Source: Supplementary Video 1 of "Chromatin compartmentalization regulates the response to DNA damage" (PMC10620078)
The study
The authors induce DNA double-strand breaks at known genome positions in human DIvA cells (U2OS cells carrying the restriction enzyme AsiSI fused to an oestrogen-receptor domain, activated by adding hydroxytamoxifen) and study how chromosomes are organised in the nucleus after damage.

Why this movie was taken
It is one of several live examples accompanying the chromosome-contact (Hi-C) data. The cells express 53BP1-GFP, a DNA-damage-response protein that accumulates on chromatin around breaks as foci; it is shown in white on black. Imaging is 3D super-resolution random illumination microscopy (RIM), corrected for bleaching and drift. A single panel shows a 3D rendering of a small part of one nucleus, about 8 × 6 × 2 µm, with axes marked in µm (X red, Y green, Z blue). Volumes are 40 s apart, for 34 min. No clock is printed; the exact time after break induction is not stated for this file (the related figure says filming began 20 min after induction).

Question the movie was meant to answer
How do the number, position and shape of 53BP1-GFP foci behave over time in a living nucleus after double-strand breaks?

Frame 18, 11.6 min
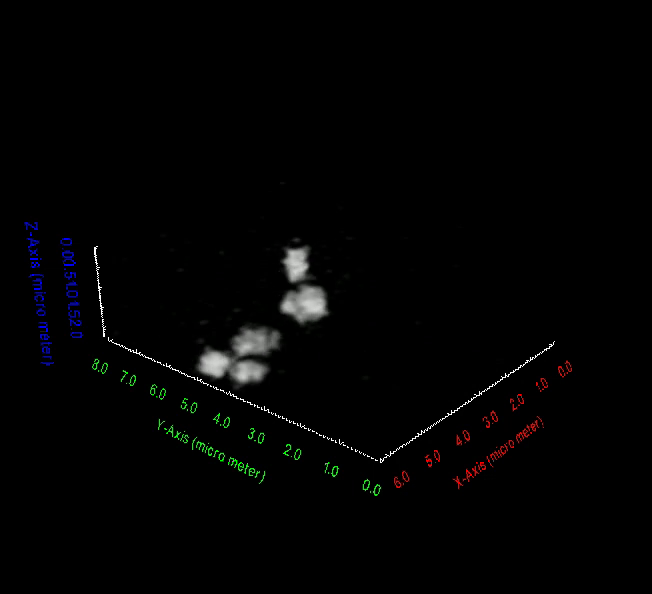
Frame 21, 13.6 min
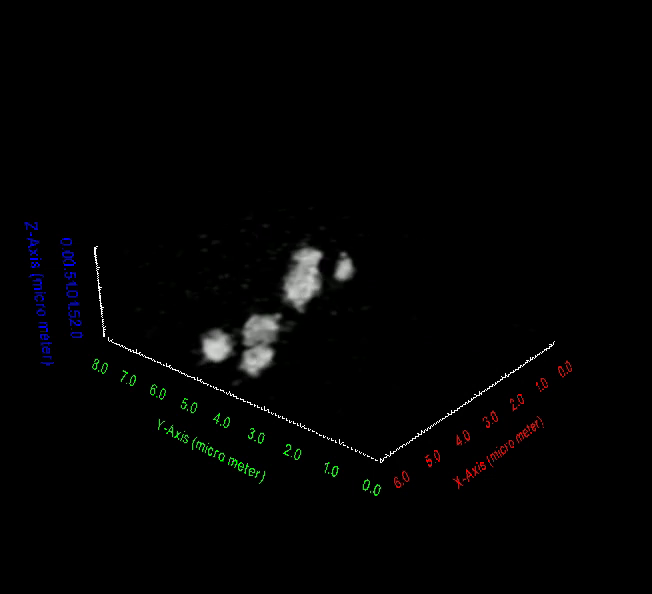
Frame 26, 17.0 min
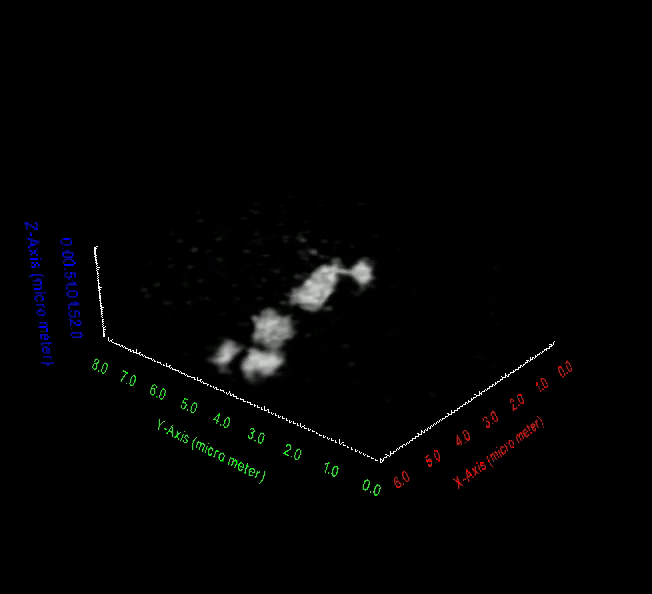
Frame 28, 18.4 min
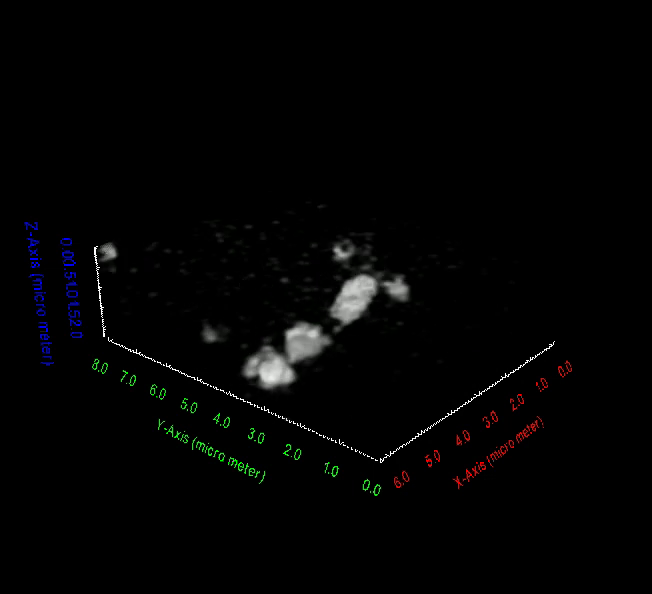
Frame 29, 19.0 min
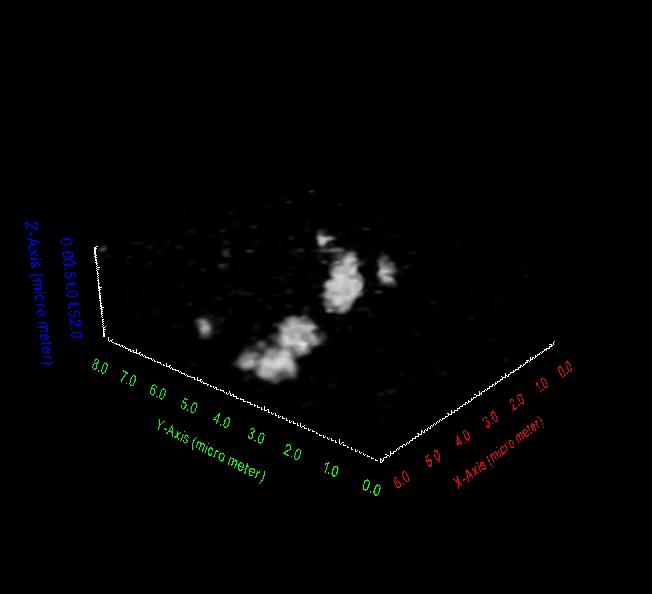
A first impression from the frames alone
Touching 53BP1 domains have different fates: one pair joins within about two volumes, another abuts for more than ten minutes without blending. Seen: the original domain and its neighbour are separate at 11.6 min, share a faint seam at 12.2 min, form one body by 13.6 min and stay linked to the end. The middle and small/core domains lie against each other from about 12 min, yet a seam or brightness step is still visible at 17.0, 21.1 and 23.1 min. Both pairs are in the same nucleus, similar in size and imaged together, so proximity and available 53BP1 do not seem enough to decide fusion. Inference: chromatin state, chromosome identity, domain age or a physical barrier may set compatibility. Known from the study system: damaged TADs cluster selectively. A persistent boundary between touching domains is less expected than simple droplet fusion. Overlap in depth could mimic either outcome.

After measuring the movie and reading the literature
Some touching DNA-damage spots keep a visible seam
In one nucleus, one pair of spots of a DNA-repair protein merged on screen within about a minute while one neighbouring pair usually showed a line between them for about 12 minutes, but the display hides depth, so neither pair is proven to have touched.

The deciding test, whether the foci touch in depth, cannot be run: the movie is one fixed rendered view. What follows concerns one pair of each kind in one nucleus.

Damaged chromatin marked by 53BP1 gathers into clusters, and the question is whether two neighbouring pairs behave differently when they meet. I scored how dark the path between two peaks is; 1 means no seam. The upper pair rose from 0.29 at 11.6 min to 0.90 one volume later and stayed at or above 0.86 in 6 of 6 frames to frame 24. The lower pair scored 0.56-0.88, and 15 of 18 scored frames fall below 0.83, the lowest value of the single late body. A difference is therefore visible for about 12 min.

Several results weaken it. The lower pair jumped to 0.88 at the same step as the upper pair, then its seam came back. It is one object at a moderate threshold in many frames. It ends as one body from frame 38; its signal falls at frame 37, but other foci dim then too, so fading, clipping and merging cannot be told apart. The upper body is lobed again around 23-25 min, down to 0.75. Pair peaks were hand-picked and may be misassigned at frames 28 and 31.

Depth is the main problem. In Video 3 the box's rear edge has contrast 251 on black but 8.5 behind foci, so that rendering is opaque and a near focus can draw its outline across a far one. The same is inferred, not tested, for Video 1. Movements gave no sign of a physical link in the lower pair, though that test is weak.

Long-lived seams appear in 2 of 5 other movies: clearly in Video 3 for about 10 min and loosely in Video 4. The side-by-side contrast was not shown in any of the five.

The nearest paper is the source itself. It reports slow fusions that mostly fail to become round, shows one relaxing and one non-relaxing event, and argues for chromatin bridging. Subcompartments inside 53BP1 foci are also known. What remains new is a descriptive comparison within one nucleus.

My reading: variable, slow joining exaggerated by opaque rendering (about 60%); depth overlap alone is next (about 27%). Selective compatibility is about 10%, with cause untested. Raw stacks of Video 3's pair would be the quickest check.

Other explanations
1. Depth overlap only, lower pair never touching, about 27%. For: one view through a slab seen obliquely (inference from the axes); axial resolution 260 nm vs 115 nm lateral; middle-core spacing varies as much as middle-left (rms step 7.0 vs 5.4 px, 15 and 11 steps). Against: they stay screen neighbours for about 12 min; the linkage test is weak.
2. Selective compatibility (chromatin state, chromosome, age, barrier), about 10%. For: cluster-prone and not-cluster-prone breaks in Fig. 2j. Against: no locus or chromatin label, 1 pair of each kind, and the lower pair's early rise to 0.88.
3. Texture or noise only, about 3%. Against: single-focus controls.
The upper pair may also be stacked in depth; one object from frame 19 makes this less likely, not excluded.

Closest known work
Nearest: PMC10620078 (source, opened by keyword): same cells and movies; slow, variable, often non-round fusion. What is left as new: one in-nucleus comparison of a quickly joined pair with a seamed pair, and a scored 10-min groove in Video 3; both descriptive.
PMC12461648 (opened by keyword): compact versus amorphous 53BP1 foci with subcompartments; no paired contact timing.
PMC8988007 (opened by keyword): tethered telomere condensates rarely meet and coalesced in 11 of 24 optogenetic attempts; different body.
PMC9340495 (opened by keyword): subcompartments in repair foci; no fusion timing in the passages read.
PMC8613291 and PMC11788481 (abstracts only): chromatin slowing nucleolar coalescence, and kinetic arrest of droplet fusion, both simulations.

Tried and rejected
Threshold as fusion test: rejected, since both pairs merge at 110 in many frames. Display brightness as protein amount: rejected because it plateaus. Co-movement as contact test: no clear difference. Two flawed occlusion tests (a check missed the line; a check included vertical edges) discarded for a check. 'Persistent to the end' rejected: lower group is single from frame 38. 'Only the upper pair joins in one step' dropped: the lower pair made the same step, then reversed.

